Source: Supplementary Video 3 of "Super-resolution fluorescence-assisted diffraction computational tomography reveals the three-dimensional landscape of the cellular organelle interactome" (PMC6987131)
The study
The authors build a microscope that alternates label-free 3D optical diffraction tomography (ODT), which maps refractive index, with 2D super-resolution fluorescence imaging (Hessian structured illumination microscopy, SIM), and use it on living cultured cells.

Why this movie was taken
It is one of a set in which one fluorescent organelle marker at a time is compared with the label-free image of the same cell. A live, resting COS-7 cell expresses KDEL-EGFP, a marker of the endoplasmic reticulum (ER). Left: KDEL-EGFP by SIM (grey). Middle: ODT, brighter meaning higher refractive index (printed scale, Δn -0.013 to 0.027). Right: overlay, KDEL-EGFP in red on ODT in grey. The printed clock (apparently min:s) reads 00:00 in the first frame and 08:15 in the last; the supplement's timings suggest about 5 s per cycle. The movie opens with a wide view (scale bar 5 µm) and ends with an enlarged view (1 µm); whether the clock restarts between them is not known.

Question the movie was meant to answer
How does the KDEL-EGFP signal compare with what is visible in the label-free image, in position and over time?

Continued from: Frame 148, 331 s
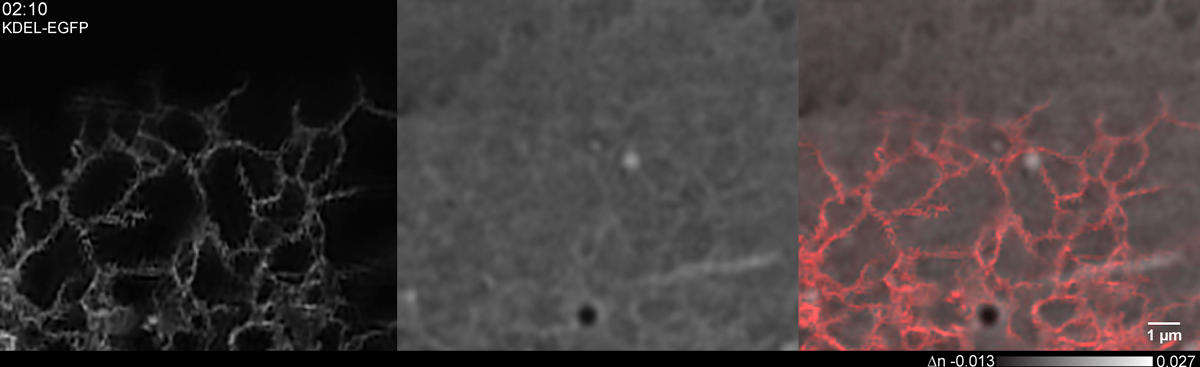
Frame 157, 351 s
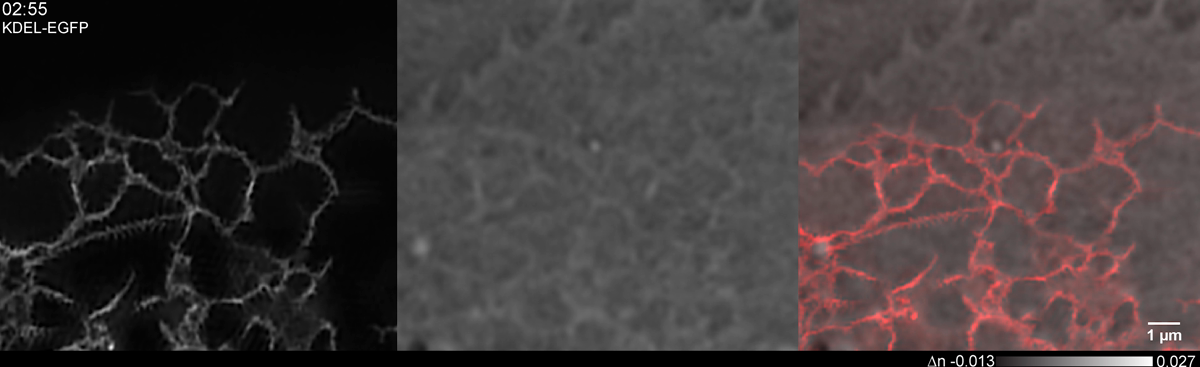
The ER enlarges its main opening, then a tubule crosses it in the wake of a running organelle. The horizontal tubule seen deeper in at 02:15 is gone by 02:25, leaving one wide space by 02:35. A short KDEL-EGFP strand then projects into it, keeping a free end to 02:55 while changing angle, so it is probably a growing or searching tubule that has not fused.

The moderately dense body heads inward by 02:25, when an ER tubule curves around it. At 02:45 it starts to streak, and within the next 5 s it runs about 4 µm across the opening, at least 0.8 µm/s. At 02:50 a straight KDEL-EGFP tubule about 4 µm long, absent 5 s before, lies along that path with its far end at the body, and by 02:55 it is about 5 µm long and still ends there. The body therefore probably towed the tubule out, as moving endosomes and lysosomes do in other cells; a tubule following the same microtubule would look similar. Its comb-like edge suggests movement during SIM acquisition.

Label-free edges outline the rounded polygon at 02:40 and its outer side wall at 02:55, but the new long tubule has no distinct partner. Persistent walls seem easier for ODT to register than moving ones. The mitochondrion withdraws deeper.

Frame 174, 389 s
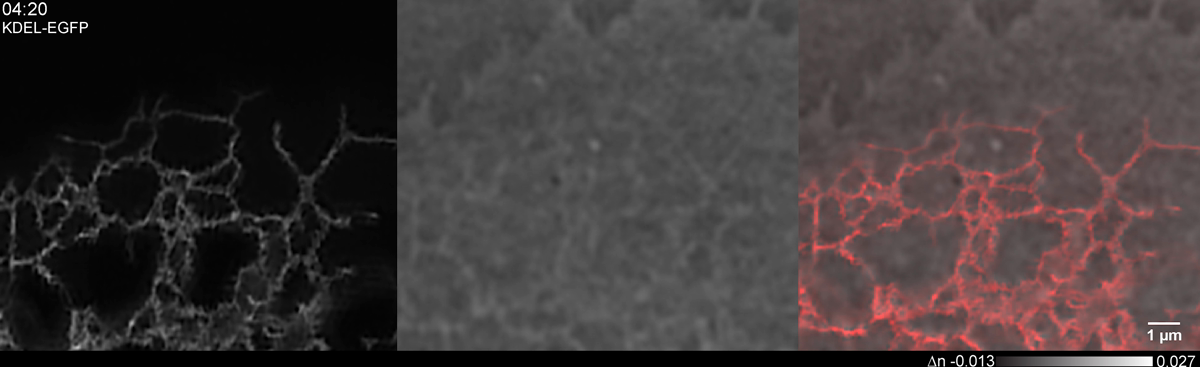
The ER loses its long cross-tubule within 15 s. At 02:55 the tubule's far end is still on the moderately dense body; at 03:00 it sits instead on the opening's wall while the body rests nearby, and by 03:10 the tubule is gone and the body is at the edge of view. Detachment from the body and then from the wall, followed by retraction, would explain this. The opening it divided stays unbridged to 04:20 while its walls shift.

Smaller loops form on the opening's marginal side. A blind KDEL-EGFP strand at 03:35 is followed by a closed loop there at 03:50, probably through growth and fusion, although a sliding tubule could also close it. Near the margin, a free-ended arm lengthens largely because its junction slides inward while its tip barely moves, perhaps held by a microtubule.

Rounded label-free outlines partly follow these smaller polygons at 04:05, and look fainter by 04:20. The network reshapes wall by wall rather than drifting as a whole.

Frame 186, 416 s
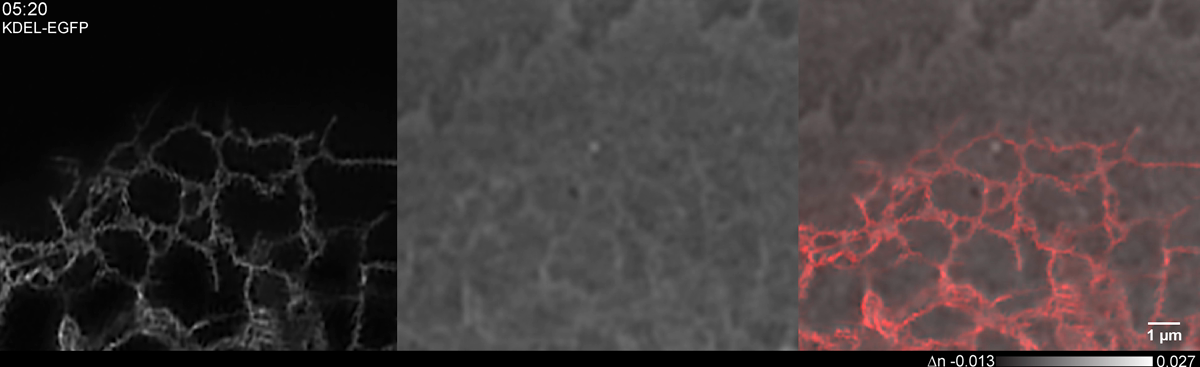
The ER fills space near the margin with closed meshes while remaining connected. The free-ended arm beside the main opening is no longer distinct by 04:30, and a curved tubule encloses that space. It may be the same arm after fusing, or a tubule that slid in. Cross-connections then subdivide the area by 05:20.

Deeper in, a faint strand crosses a large opening from about 04:30, is clearest as a straight tubule at 04:50 and 05:10, and is lost by 05:20 as smaller polygons take over. Elsewhere, KDEL-EGFP rounds up around one opening from 04:40. A strand projects into it from about 05:00, and at 05:20 a blind one remains, probably a tubule searching for a partner.

One neighbouring mesh is filled rather than empty: even KDEL-EGFP about two to six times as strong as in adjacent openings occupies it from 04:20 to 05:20 and stops sharply at the bounding tubules. It is probably a small sheet, or a tubule matrix too fine to resolve, because out-of-focus ER would not keep to the mesh for a minute.

Label-free contrast traces part of the rounded rim at 04:50, and again follows some redrawn walls at 05:20, supporting the ER reading. A tiny low-index body shifts under 1 µm while the walls around it are rebuilt, so local tubule dynamics rather than bulk flow drive the change.

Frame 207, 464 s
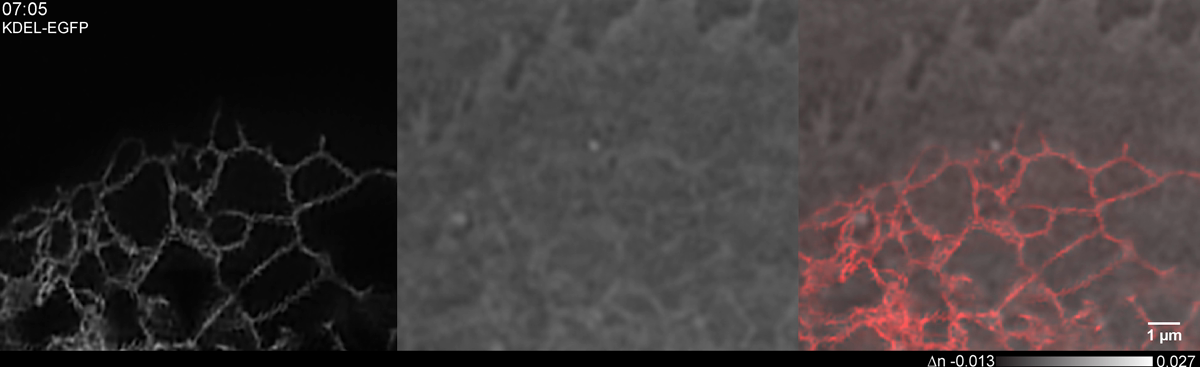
The ER keeps some walls while rebuilding others around them. A rounded polygon on the inner side of the low-index body can be followed from 05:55 to 07:05, but deeper in a strand reaches across an opening from 05:35 to 06:15 and is gone by 06:30. By 06:50 a straight tubule about 4 µm long crosses deeper meshes.

Beside it lies a three-sided patch evenly filled with KDEL-EGFP, present from about 06:15 to 07:05, before and after the tubule arrives. Its signal is about three times that of the adjacent openings and ends sharply at the bounding tubules. This fits a small sheet spread at a junction better than a tubule sweeping during SIM acquisition, though a very fine matrix is possible.

Tubules also fit themselves around organelles. KDEL-EGFP forms a tight ring around the low-index body at 05:35, then a looser mesh; another loop briefly surrounds a passing dense body. Contact is plausible, but the rings do not last.

Label-free edges follow several walls at 05:35 and 05:55, and arch with the upper polygon at 07:05, while fine strands stay unmatched. Narrow clefts open at the cell edge from about 05:45, probably local retraction.

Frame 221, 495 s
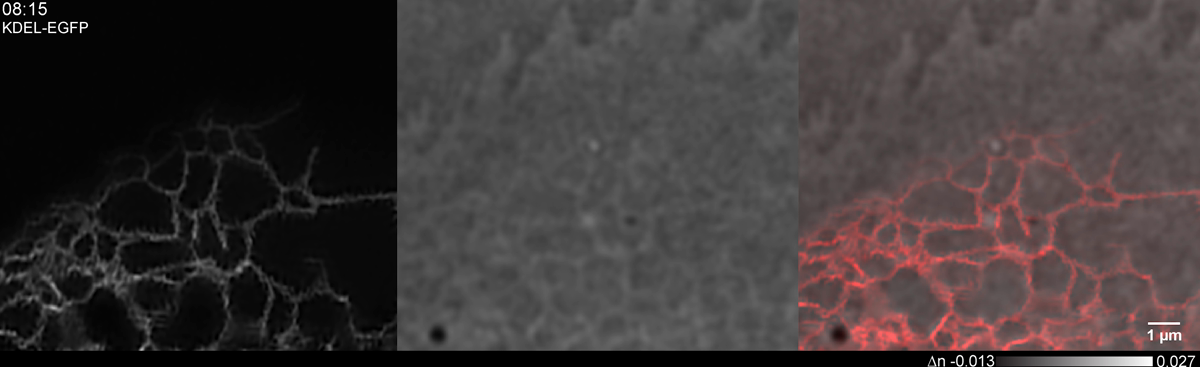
The ER stays one network to the end but redraws most of its meshes, and an organelle again shares its path. The moderately dense body dwells until 07:30, then creeps about 1.5 µm. By 07:50 a KDEL-EGFP tubule already spans the opening ahead of it; by 07:55 the body has run some 2.3 µm alongside to the tubule's far end, at least 0.45 µm/s, and it stays there in a small mesh to 08:15. This order favours a shared microtubule track over the body pulling the tubule out, although a sliding tubule is possible.

A thin, free-ended strand extends from 07:15 toward the margin and is still faintly present at 08:15. Near the margin, small closed meshes form.

Label-free edges outline a rounded deep polygon clearly at 07:15 and 07:30 and look weaker afterwards. The overall agreement does not fade, however: in the wide view the label-free texture of this region matches KDEL-EGFP as well at 08:15 (correlation about 0.5) as at the start. Refractive index thus carries a low-contrast copy of the ER throughout, while fluorescence shows it far more clearly. The enlargement hides some of this because its two images are offset there by a few tenths of a micrometre. A vacuole-like body enters by 07:40 and then stalls.

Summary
The ER of this resting COS-7 cell works as one continuous tubule network whose connections are constantly remade. In the wide view (00:00–08:15), KDEL-EGFP polygons changed within tens of seconds without fragmentation or swelling. Over the same minutes the cell margin beyond the thick fold retracted by several micrometres, and the outer limit of the ER receded by about 2 to 5 µm. A crowded patch formed by 02:45, was tightest at 04:40 and then loosened as the closest packing moved deeper, so it was probably packed, mobile tubules. Probable mitochondria alternated between rods and aligned threads.

The enlargement held the 00:20 view, then replayed 00:00–08:15. A tubule bridged an opening at 02:05 and was a stub at 02:10; another crossed at 02:50, ending on an organelle that had just run about 4 µm, and was gone by 03:10. Some polygons lasted longer, one from 05:55 to 07:05. Two meshes stayed evenly filled with KDEL-EGFP for 50 s or more (04:20–05:20, 06:15–07:05), probably small sheets. Growth, fusion, sliding and detachment probably all contribute. Organelles moved independently, in runs and pauses, which fits motor transport along microtubules, known from other cells, better than bulk flow.

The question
The movie answers this largely yes for the thin cytoplasm. There, outside dense and low-index bodies, the faint label-free texture follows KDEL-EGFP in every frame (correlation about 0.5, range 0.4 to 0.6), as well at 08:15 as at 00:00. The agreement is time-locked: pairing KDEL-EGFP with label-free images 5 s apart lowers it to about 0.4, and 50 s apart to below 0.1. The lacework is therefore mostly ER remodelling with its label, and single edges show this in the held enlargement (the 245 s frame) and at 00:55, 01:45 and 05:20.

The match has limits. The contrast is low, so much of the texture is not explained by KDEL-EGFP, and many single tubules, such as the 02:05 bridge, have no distinct partner by eye. Mitochondria and granules dominate deeper contrast, although the texture between them still partly follows crowded tubules. In the enlargement the two images are offset by up to about half a micrometre, changing with time, which makes the overlap there look poorer than it is.

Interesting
First, ER and organelles share paths. Between 02:45 and 02:50 a moderately dense body ran about 4 µm and a new tubule lay along its path, ending on it; at 07:50, by contrast, a tubule already spanned the opening before a body ran alongside within 5 s. Organelles may sometimes tow tubules and sometimes use the same microtubule. The association is clear, the mechanism uncertain. Imaging microtubules, lysosomes and lipid droplets together, with brief nocodazole treatment, would test it.

Second, the ER's outer limit moves inward by more than the margin on one flank: there the margin stays almost fixed while the ER front retreats about 2 to 3 µm, leaving an ER-poor border. Nearer the fold the margin itself retracts and the ER follows it. Total KDEL-EGFP signal in the wide view stays within about a tenth, so bleaching does not explain this, but local focus change could still dim thin tubules. I am fairly sure of the retreat. Volumetric imaging with membrane and microtubule markers would test its cause.

Third, probable mitochondria align into threads and separate again (02:20, 04:40, 05:50), suggesting transient alignment without lasting fusion. Confidence is low to moderate. Photoactivated matrix GFP would show whether contents mix.

